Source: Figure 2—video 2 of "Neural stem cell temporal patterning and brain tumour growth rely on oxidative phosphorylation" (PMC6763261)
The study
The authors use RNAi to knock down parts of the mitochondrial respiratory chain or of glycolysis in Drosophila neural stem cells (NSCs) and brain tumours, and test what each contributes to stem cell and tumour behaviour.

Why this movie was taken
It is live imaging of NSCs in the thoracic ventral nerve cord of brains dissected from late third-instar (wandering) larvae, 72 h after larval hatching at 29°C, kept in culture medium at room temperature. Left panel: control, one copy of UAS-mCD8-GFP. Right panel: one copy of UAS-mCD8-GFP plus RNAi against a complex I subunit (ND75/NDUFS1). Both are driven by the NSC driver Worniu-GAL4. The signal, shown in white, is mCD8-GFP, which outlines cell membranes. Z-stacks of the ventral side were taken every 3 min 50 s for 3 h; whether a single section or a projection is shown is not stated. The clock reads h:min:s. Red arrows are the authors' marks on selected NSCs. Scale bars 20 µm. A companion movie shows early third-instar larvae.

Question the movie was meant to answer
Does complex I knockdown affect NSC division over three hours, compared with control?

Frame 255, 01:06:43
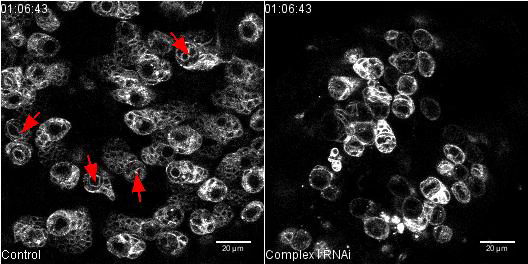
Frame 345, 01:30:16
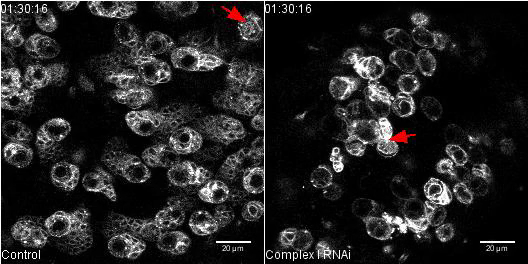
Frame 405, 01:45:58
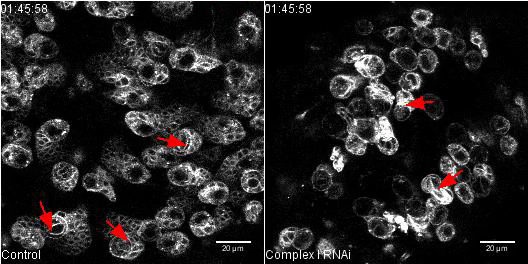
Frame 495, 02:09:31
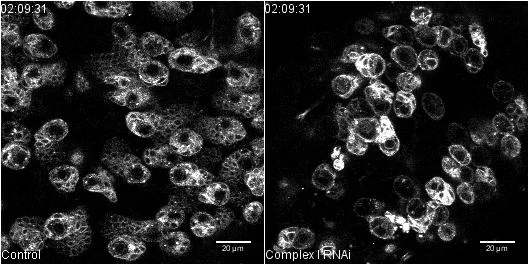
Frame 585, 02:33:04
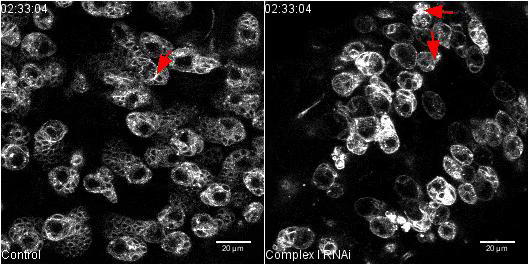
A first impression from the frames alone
Complex I-depleted NSCs keep the mitotic membrane ring or sheet stage about twice as long as controls, so mitosis itself seems slowed as well as rarer. Frames: in five knockdown NSCs, rings or sheets of mCD8-GFP around the clear space last about 20-35 min before speckle or partition. Most control NSCs pass through this stage in about 4-16 min (upper central NSC at 0:35-0:43 and 2:13-2:33, central NSC at 1:38-1:50). Known: a CD8-GFP-labelled membrane envelope persists around the neuroblast spindle (PMC8491657, cited in the notes). Inference: part of the effect of complex I loss lies in prophase, the spindle checkpoint or envelope remodelling. This is a different reading from a pure interphase or G1/S delay. Possible causes are low ATP, altered redox state or a checkpoint response. The background asks only whether division is affected.

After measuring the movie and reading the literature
Stem cells lacking complex I seem slower in mitosis
In one movie, all six fly neural stem cells with a damaged mitochondrial respiratory chain whose division could be timed took about twice as long as fifteen control divisions (about 29 versus 12-14 minutes) to pass the part of mitosis before the cell splits, but only one brain of each kind is shown.

When a fly neural stem cell enters mitosis, its nuclear envelope is rebuilt into layered sheets around the spindle, and CD8-GFP labels them. Mitosis here therefore shows as a sharp ring or straight sheets in a rounded cell, then a brief speckled phase, usually with a visible partition, then a new dark nucleus.

What cannot be tested comes first. There is one brain per genotype per movie and no chromatin, tubulin or lamin marker. Genotype as cause, the exact substage and any checkpoint role remain untested.

What is seen: the late-L3 movie has 47 true images 3 min 55 s apart. In shuffled, arrow-masked strips, 6 timed knockdown mitoses (of 9 identified) kept the ring or sheet stage for 23.5-35 min, median 29. Fifteen control divisions (of about 27) took 8-20 min, median 12, with no overlap. Masking was imperfect, because I had seen the cells. A pixel measure relative to each cell's own baseline agrees on average: the knockdown mean is raised from about 24 min before speckle, the control mean from about 12.

What speaks against it: three knockdown mitoses could not be timed, and one dim cell may have been as quick as controls. The pixel measure varies widely between cells, and a second one, ridge strength, failed to separate the genotypes. In the companion movie three of six knockdown cells were readable, at about 25, at least 35 and at least 45 min, against about 10-28 min in eight controls. Its only complete knockdown event overlaps the slowest controls. Nuclear re-formation is about equal in most cells, but was slow in one of six knockdown cells and about one image later on average. A mildly slow preparation is thus possible, though it would not explain a doubling confined to the earlier stage. Brightness is a weak explanation: the companion control has twice the GFP dose.

The observation is confirmed for this movie; the interpretation is partly supported. Low ATP is not established: resting ATP was normal after complex V knockdown.

The source passages and figures I read do not report this. The movies are used to show rarer division, the delay is placed at G1/S, G2 and M are pooled, and the stills skip the ring stage. The nearest paper I opened shows respiratory-chain drugs delaying mitotic exit in HeLa cells. What is left as new is the measured delay in unsynchronised neural stem cells with genetic knockdown. NEB-to-anaphase timing with histone and tubulin markers in several brains per genotype, with and without mad2, would decide it.

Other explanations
1. Brain-specific condition (temperature, health, light dose). For: one brain per genotype per movie, room temperature uncontrolled, same session not proven, KD exit also slightly slow. Against: exit not doubled on average; same direction in a second pair of brains. About 0.22.
2. Brighter KD label shows the ring earlier. For: many KD cells are bright, dim ones were often untimeable. Against: dimmer KD cells (right-hand, further upper) still give 23 and 35 min; each cell is its own baseline; in video 1 the control has two GFP copies and KD one. About 0.12.
3. Selection of long cells. For: 5 of 6 were picked by the first reader, 3 of 9 KD mitoses are untimed, one possibly short. Against: no timed KD cell is as short as any control. About 0.12.
4. Longer prophase only, with normal NEB-to-anaphase time (given a real delay). For: some KD cells hold rounded rings (curled). Against: others hold straight sheets or chambers for about 15 min (base, lower). About 0.35; not separable without chromatin.
5. Low ATP as mechanism: resting ATP was unchanged with complex V knockdown; complex I was not tested in that passage. Untested.

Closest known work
Nearest opened: PMC7998912. In HeLa cells rotenone or antimycin delays exit from nocodazole block, with multipolar spindles and blocked cyclin B degradation. Same: respiratory-chain block slows mitosis. Differs: drugs (rotenone also affects microtubules), cancer line, pre-arrested cells.
PMC13694716 (opened in passages): knockdown of complex I subunit NDUFA3 in HeLa gives misaligned and lagging chromosomes and mitotic death, partly relieved by ATP or NAC. No mitotic duration in the passages read.
PMC8491657 (opened, first part): CD8-marked envelope persists in neuroblast mitosis; no metabolism in that part.
PMC6763261 (source, opened): fewer divisions, G1/S delay, no M length.
Abstract only, not opened: PMC1343549 (anoxia arrests C. elegans blastomeres in interphase, prophase or metaphase) and PMC5632912 (oxidative stress delays prometaphase/metaphase through MAD2L1 in mouse zygotes), a check.
Left as new: a measured, roughly doubled pre-anaphase stage in unsynchronised neural stem cells in explanted brain with genetic complex I knockdown. Seven searches found none; paywalled work is not covered.

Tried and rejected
Ridge strength and coefficient of variation as automatic detectors: ridge did not separate genotypes; variation was noisy, with an early fall in the KD mean. Arrow durations as a proxy for mitosis length: rejected, arrows start late. Timing top-rim, top-left and bottom-left KD mitoses: onset not visible. A small neighbour at the lower right (ring about 1:06-1:30) was not counted: NSC identity uncertain. Slippage in the curled NSC: no clear in-plane partition, z-oriented division not excluded. Spliced frames: none, steps are regular.

